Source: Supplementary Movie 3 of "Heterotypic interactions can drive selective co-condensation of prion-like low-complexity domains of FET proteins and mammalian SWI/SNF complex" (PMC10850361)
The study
The authors examine prion-like domains (PLDs), disordered low-complexity protein regions, from FUS and from subunits of the mSWI/SNF chromatin remodeler, including SS18. They test how these domains behave alone and in mixtures, with purified proteins and in living cells.

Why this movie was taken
It is part of a light-activation test in live HEK293T cells co-expressing two proteins. GFP-SS18 PLD is green. OptoFUS PLD-NLS is red: Cry2, which self-associates under blue light, fused to mCherry, the FUS PLD and a nuclear localization signal. Blue light (488 nm) is used to trigger FUS PLD condensation in the nucleus. The cells filmed here already contain GFP-SS18 PLD condensates before activation. Left panel green, middle red, right merge. Confocal imaging, 36 frames; the printed clock runs 00:00 to 01:10 (probably min:s, so about 2 s per frame). The exact moment blue light starts is not stated. Scale bar 10 µm. The lower part of the last frame is black.

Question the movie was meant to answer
Under blue light, does the distribution of the red protein change, when and where, and how does it relate to the green protein?

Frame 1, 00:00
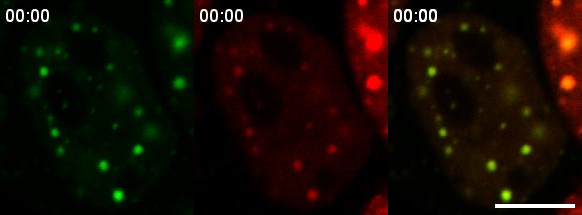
The nucleus of this HEK293T cell holds two disordered, low-complexity proteins that can condense through many weak, reversible contacts; in other work tyrosines drive this for both SS18 and the FUS PLD (PMC8253816, PMC7947763). GFP-SS18 PLD has already separated into a dense phase, with about twenty clear puncta of up to roughly a micron, plus dozens of faint specks, over a dilute pool. The blurred puncta probably lie out of focus.

OptoFUS PLD-NLS is still mostly dissolved: its mCherry signal fills the nucleoplasm evenly and spares rounded voids, probably nucleoli. It is already enriched at the SS18 puncta, roughly twofold at a typical one and four- to fivefold at the brightest, suggesting that SS18 condensates already recruit some FUS PLD as a client, although GFP bleed-through could contribute. The neighbouring nucleus contains far more OptoFUS, and its condensates are rich in both proteins, consistent with recruitment or co-condensation rising with concentration.

Blue light makes Cry2 oligomerize, which raises the valence of the attached FUS PLDs and lowers the concentration they need to condense. The test is whether FUS then joins the SS18 condensates, builds separate ones, or does both. Because the 488 nm light that excites GFP also activates Cry2, this frame may not be a strictly dark baseline.

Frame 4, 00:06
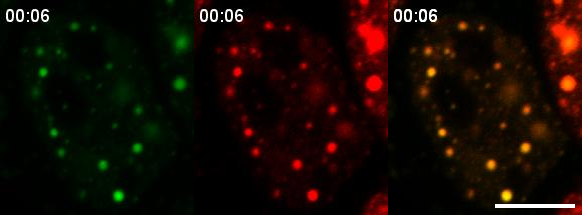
Blue light is evidently acting now: OptoFUS PLD-NLS leaves the nucleoplasm and concentrates where SS18 PLD had already condensed. In puncta dim enough to measure, peak mCherry doubles by 00:02 and reaches about 2.5 times its starting value by 00:06, in ever smaller steps; the brightest now saturate the display. The dilute FUS pool loses about a quarter of its signal. This is redistribution, since total nuclear mCherry rises only about a tenth, and it is limited probably by Cry2 oligomerization and by diffusion to the nearest condensate. Multivalent FUS PLDs would bind the SS18 network more strongly, and joining an existing dense phase avoids the cost of nucleation.

Some forty to fifty faint mCherry specks also emerge between the main puncta, where about five could be detected before. Most sit on faint GFP specks, many already there at 00:00, so even the smallest SS18 clusters seem to recruit FUS.

GFP dims by about 10%, probably by bleaching or energy transfer to mCherry, so bleed-through cannot explain the FUS gain.

The OptoFUS-rich neighbour turns granular with many small FUS clusters, suggesting that higher supersaturation allows new nucleation alongside recruitment, and a faint shoulder on its largest mixed body becomes a bright second lobe.

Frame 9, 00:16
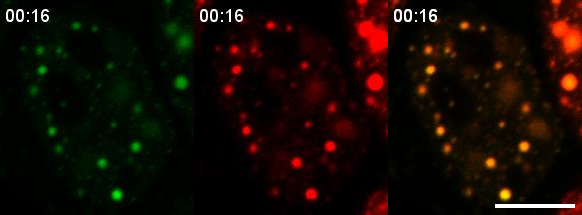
The main nucleus finishes the fast phase and slows: OptoFUS PLD-NLS stays in the SS18 condensates, unsaturated puncta gain about another 15% in mCherry and then level off by about 00:12, and the dilute pool thins by a further seventh or so. That fits an approach to a steady partition between dense and dilute phases, with molecules probably still exchanging. The largest puncta saturate the mCherry display, so any further gain there is hidden. The puncta keep their number and arrangement and show no clear fusion; their small, mostly shared shift is nuclear movement. Chromatin probably restrains them, so coarsening by collision is rare. On average GFP in the puncta no longer falls, so its early dip has ended and nothing suggests that arriving FUS displaces SS18 PLD.

In the OptoFUS-rich neighbour, the fine clusters become sparser and the nucleoplasm between the large condensates darkens. Small clusters are probably merging or dissolving into larger bodies, though loss of focus could contribute. Its large condensates saturate the mCherry display, so their gain cannot be judged.

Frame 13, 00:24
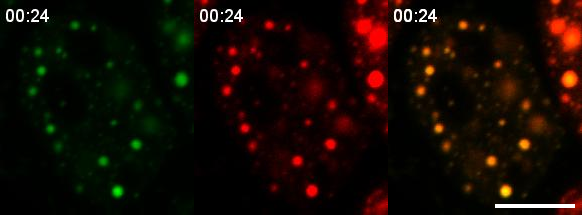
Recruitment into the main nucleus's condensates has essentially plateaued: OptoFUS PLD-NLS stays concentrated with SS18 PLD, and the dilute pool drains only slightly further. Light-driven assembly therefore probably did most of its work in the first ten seconds or so, leaving dense and dilute FUS PLD near balance. Paired mCherry and GFP puncta persist, with no clear new FUS-only bodies. GFP in the puncta is steady or slightly higher, so SS18 PLD is not leaving as FUS accumulates.

The puncta drift by up to about 0.4 µm, by different amounts across the nucleus, while condensates in the neighbour move by 0.3 to 0.4 µm in the same direction as those on the facing side. This suggests shared movement of the two cells plus slight deformation or rotation of the nucleus, carrying condensates along with the surrounding chromatin, rather than independent diffusion.

In the OptoFUS-rich neighbour, two large bodies whose outlines ran together become more distinct, with a notch deepening between them, instead of rounding into one. They may be too viscous or too tethered to fuse, or may lie at different depths and be coming apart in projection; a slight change of focus could also reveal the gap.

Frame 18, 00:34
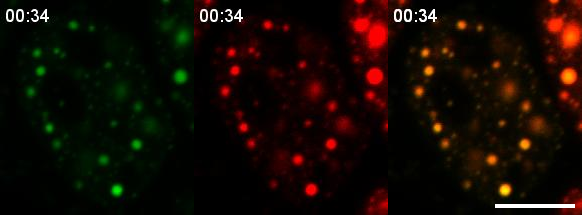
The mixed condensates are holding steady: OptoFUS PLD-NLS stays with the SS18 PLD in the main nucleus, with no clear new puncta or fusion and at most a slight further loss from the dilute pool. Persistence through another 10 s supports a light-driven partition near balance, although steady totals cannot show whether molecules are still exchanging. Average GFP in the puncta also holds, some brightening while others dim as they shift, which fits small focus changes and gives no sign that SS18 PLD is leaving.

In the OptoFUS-rich neighbour, smaller condensates dominated by mCherry remain separate beside a large round one rich in both proteins. They may have formed where little SS18 PLD was available, and slow movement through crowded chromatin probably limits merging. A gap now shows between the two large neighbouring bodies, each itself compact, so they may adjoin without being joined; slow fusion, tethering or different depths remain likelier than rapid coalescence. Small, uneven displacements of puncta again suggest nuclear movement or deformation rather than directed condensate transport.

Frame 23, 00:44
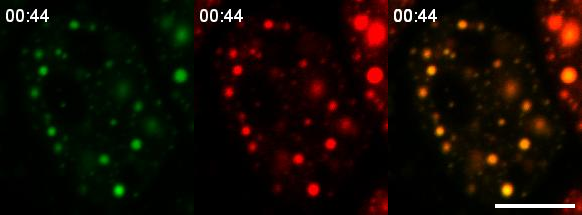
The nucleus itself is now changing more than the phase balance of the proteins. Condensates lining one flank of the main nucleus shift inward by up to about 0.5 µm over these 10 s, while those in the opposite half barely move. That is local deformation of the nucleus rather than whole-cell drift, probably transmitted through chromatin that cages the condensates. Cytoskeletal forces on the nuclear envelope could drive it, but nothing here labels them.

OptoFUS PLD-NLS and GFP-SS18 PLD travel together in every punctum that can be followed, so the mixed condensates stay intact as their surroundings deform. Small brightness changes along the moving flank are no larger than focus shifts would cause, and the dilute FUS pool looks unchanged, consistent with the plateau.

In the OptoFUS-rich neighbour, the two apparently touching large bodies still have not rounded together, and the smaller FUS-dominated condensates remain separate, so coarsening there is slow.

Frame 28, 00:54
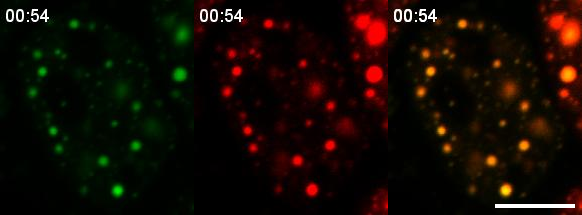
The mixed condensates remain at their plateau while the main nucleus keeps deforming gently around them. OptoFUS PLD-NLS and GFP-SS18 PLD still share every punctum that can be followed, with no clear fusion, dissolution or new FUS-only body. Along the flank that moved inward earlier, the upper condensates now shift outward by about 0.2 µm while the lower ones stay or edge slightly inward. This partial reversal suggests back-and-forth nuclear fluctuation rather than steady displacement, with chromatin probably carrying the condensates.

In the OptoFUS-rich neighbour, a small, so far FUS-dominated condensate beside the large round one becomes brighter and more compact over several seconds, as the faint specks trailing from it fade. Its GFP climbs by more than half while that of the round body rises far less, so it seems to be gaining SS18 PLD as well as FUS. The specks may have merged into it, or lost molecules to it through the dilute phase, but no merger is resolved and a focus change could produce much of the pattern. The condensate stays separate from its large neighbour, and the two large adjoining bodies remain distinct, so any coarsening is confined to the smallest clusters.

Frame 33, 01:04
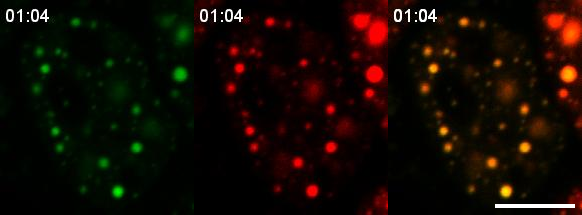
The main nucleus deforms more strongly around condensates whose composition holds steady. Puncta along the upper part of the previously mobile flank move inward and upward by about 0.4 to 0.65 µm, and some across the nucleus slip up to about 0.4 µm the opposite way along its length. The neighbour's large condensates barely move, which rules out stage drift. The pattern suggests slight rotation plus shape change, with chromatin probably carrying the condensates.

One flank punctum brightens, then dims in both mCherry and GFP, so it more likely tilts through focus than dissolves or loses one partner. Elsewhere OptoFUS PLD-NLS and GFP-SS18 PLD remain paired, with no clear fusion or new FUS-only body.

In the OptoFUS-rich neighbour, the compact condensate beside the large round one persists without joining it and gains a little more GFP, so SS18 PLD probably continues to enter it; its mCherry now nears display saturation. The two large adjoining bodies stay distinct, so large-scale coarsening remains slow.

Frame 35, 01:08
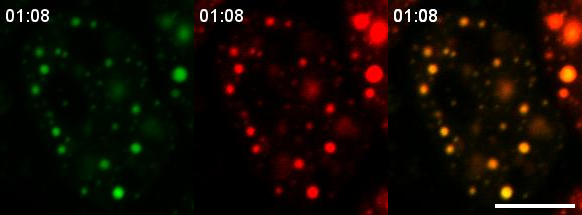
The mixed condensates hold their composition while the nucleus keeps changing shape around them. OptoFUS PLD-NLS and GFP-SS18 PLD stay paired, with no clear fusion, dissolution or new FUS-only body, and the dilute FUS pool hardly changes over these 4 s. Along the mobile flank, a low punctum continues inward by about 0.35 µm and its nearest neighbours by less, while one higher up moves outward by about 0.2 µm. The neighbour's large condensates hardly move, so this again looks like local bending or slight rotation, probably passed to the condensates through chromatin.

That higher punctum also sharpens and brightens in both mCherry and GFP. Recovery of both signals within 4 s favours movement back into focus over new recruitment, and supports reading the earlier dimming on this flank as tilt. In the OptoFUS-rich neighbour, GFP rises further in the compact condensate beside the round body, consistent with continuing SS18 PLD entry.

The light response thus remains fast recruitment into pre-existing SS18 condensates, large and small, followed by a stable condensate plateau. Without a matched nucleus lacking SS18 condensates, this movie cannot show how much they lowered the threshold for FUS condensation.

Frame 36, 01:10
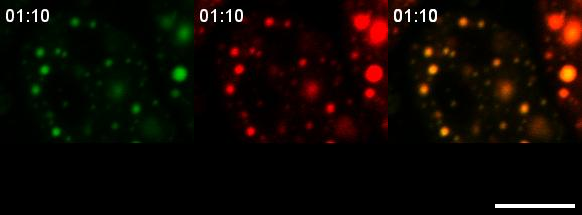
The mixed condensates do not visibly change in these last 2 s. In the upper part of the main nucleus, the only part still recorded, OptoFUS PLD-NLS and GFP-SS18 PLD remain paired in every punctum that can be followed, and positions of the sharp puncta shift by no more than about 0.1 µm, so nuclear deformation pauses here. The condensates lower in the nucleus are missing only because the image stops partway down, probably an interrupted scan; a large one is cut through at that edge, so they have not dissolved. In the neighbour, the two adjoining large bodies stay distinct and the compact condensate, now clearly carrying both proteins, still lies separate from its large round neighbour.

The recruited state has thus lasted about a minute, presumably with blue light sustaining Cry2 oligomers. Recording ends without a dark period, so whether FUS PLD would leave the SS18 condensates as Cry2 relaxes remains untested; in other work small Cry2 clusters dissociated within 10 min in the dark, while large ones could persist for an hour (PMC5601944). Nor is there a Cry2 control lacking the FUS PLD here to show that this domain directs the recruitment.

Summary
SS18 and FUS PLDs condense through many weak, reversible contacts. At 00:00 GFP-SS18 PLD already forms about twenty clear puncta and dozens of faint specks in the main nucleus, while OptoFUS PLD-NLS is mostly dissolved, spares probable nucleoli and is partly enriched at those puncta. Blue light makes Cry2 self-associate, raising FUS PLD valence. FUS then leaves the nucleoplasm and concentrates in the existing SS18 condensates: in unsaturated puncta a little over half of the gain is made by 00:02, more than three quarters by 00:06, and it levels off by about 00:12 to 00:16. The dilute FUS pool falls fast at first and keeps draining slowly to the end, to less than half its starting signal, partly perhaps through bleaching. The mixed condensates persist to 01:10 with no resolved fusion or dissolution. GFP in the puncta dips about 10% in the first seconds, probably by bleaching or energy transfer, then recovers, so SS18 PLD is retained. Small shifts run throughout, and from 00:44 the nucleus deforms locally more clearly and its condensates move with it, probably held by chromatin. The OptoFUS-rich neighbour contains mixed condensates from the start, turns granular by 00:06, then keeps fewer, larger bodies.

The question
Yes. Under blue light, OptoFUS PLD-NLS redistributes from the nucleoplasm into puncta within seconds, with a time constant of about 2 to 3 s. In the main nucleus it gathers overwhelmingly at pre-existing GFP-SS18 PLD condensates, including many faint SS18 specks; comparing 00:00 with 00:16 shows this best, and 00:44 to 01:10 shows it lasts. The movie answers clearly for distribution, site and colocalization, but only partly for timing and cause: light onset is unstated, 00:00 may not be a dark baseline, and the brightest mCherry puncta saturate. The paper's Movie 1 gives a partial comparison: in a nucleus with mostly dissolved SS18 PLD, FUS clusters also form by 00:02, scattered through the nucleoplasm, and GFP-SS18 becomes punctate with them. Pre-existing condensates therefore appear to set where FUS gathers more than how soon. Whether they lower FUS's threshold or the FUS PLD directs recruitment needs expression-matched nuclei and a Cry2-mCherry-NLS control.

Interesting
First, SS18 PLD may itself shift slowly into the dense phase. After the early dip, GFP around the main puncta rises about 12% from 00:06 to 01:08 while the dilute GFP thins and the nuclear total is steady, and faint specks carrying both proteins become somewhat clearer. FUS may draw in dissolved SS18 PLD, as Movie 1 suggests. Confidence is low to moderate, because focus changes affect individual puncta. Z-stacks that image SS18 PLD in far-red before and after activation would test this.

Second, in the OptoFUS-rich neighbour a small condensate starts FUS-dominated, then roughly doubles its GFP between 00:44 and 01:10 while the large round body beside it gains far less. FUS-rich condensates may form first and fill with SS18 PLD later. A focus change could mimic this, so confidence is moderate. Unsaturated z-stacks across many cells with calibrated expression would test it.

Third, two large bodies in that neighbour whose outlines overlap until about 00:16 become more distinct and stay so to 01:10, rather than rounding into one. They may be viscous, held by chromatin, or at different depths. Confidence is low to moderate. Z-stacks, FRAP of both proteins and longer imaging would separate these.

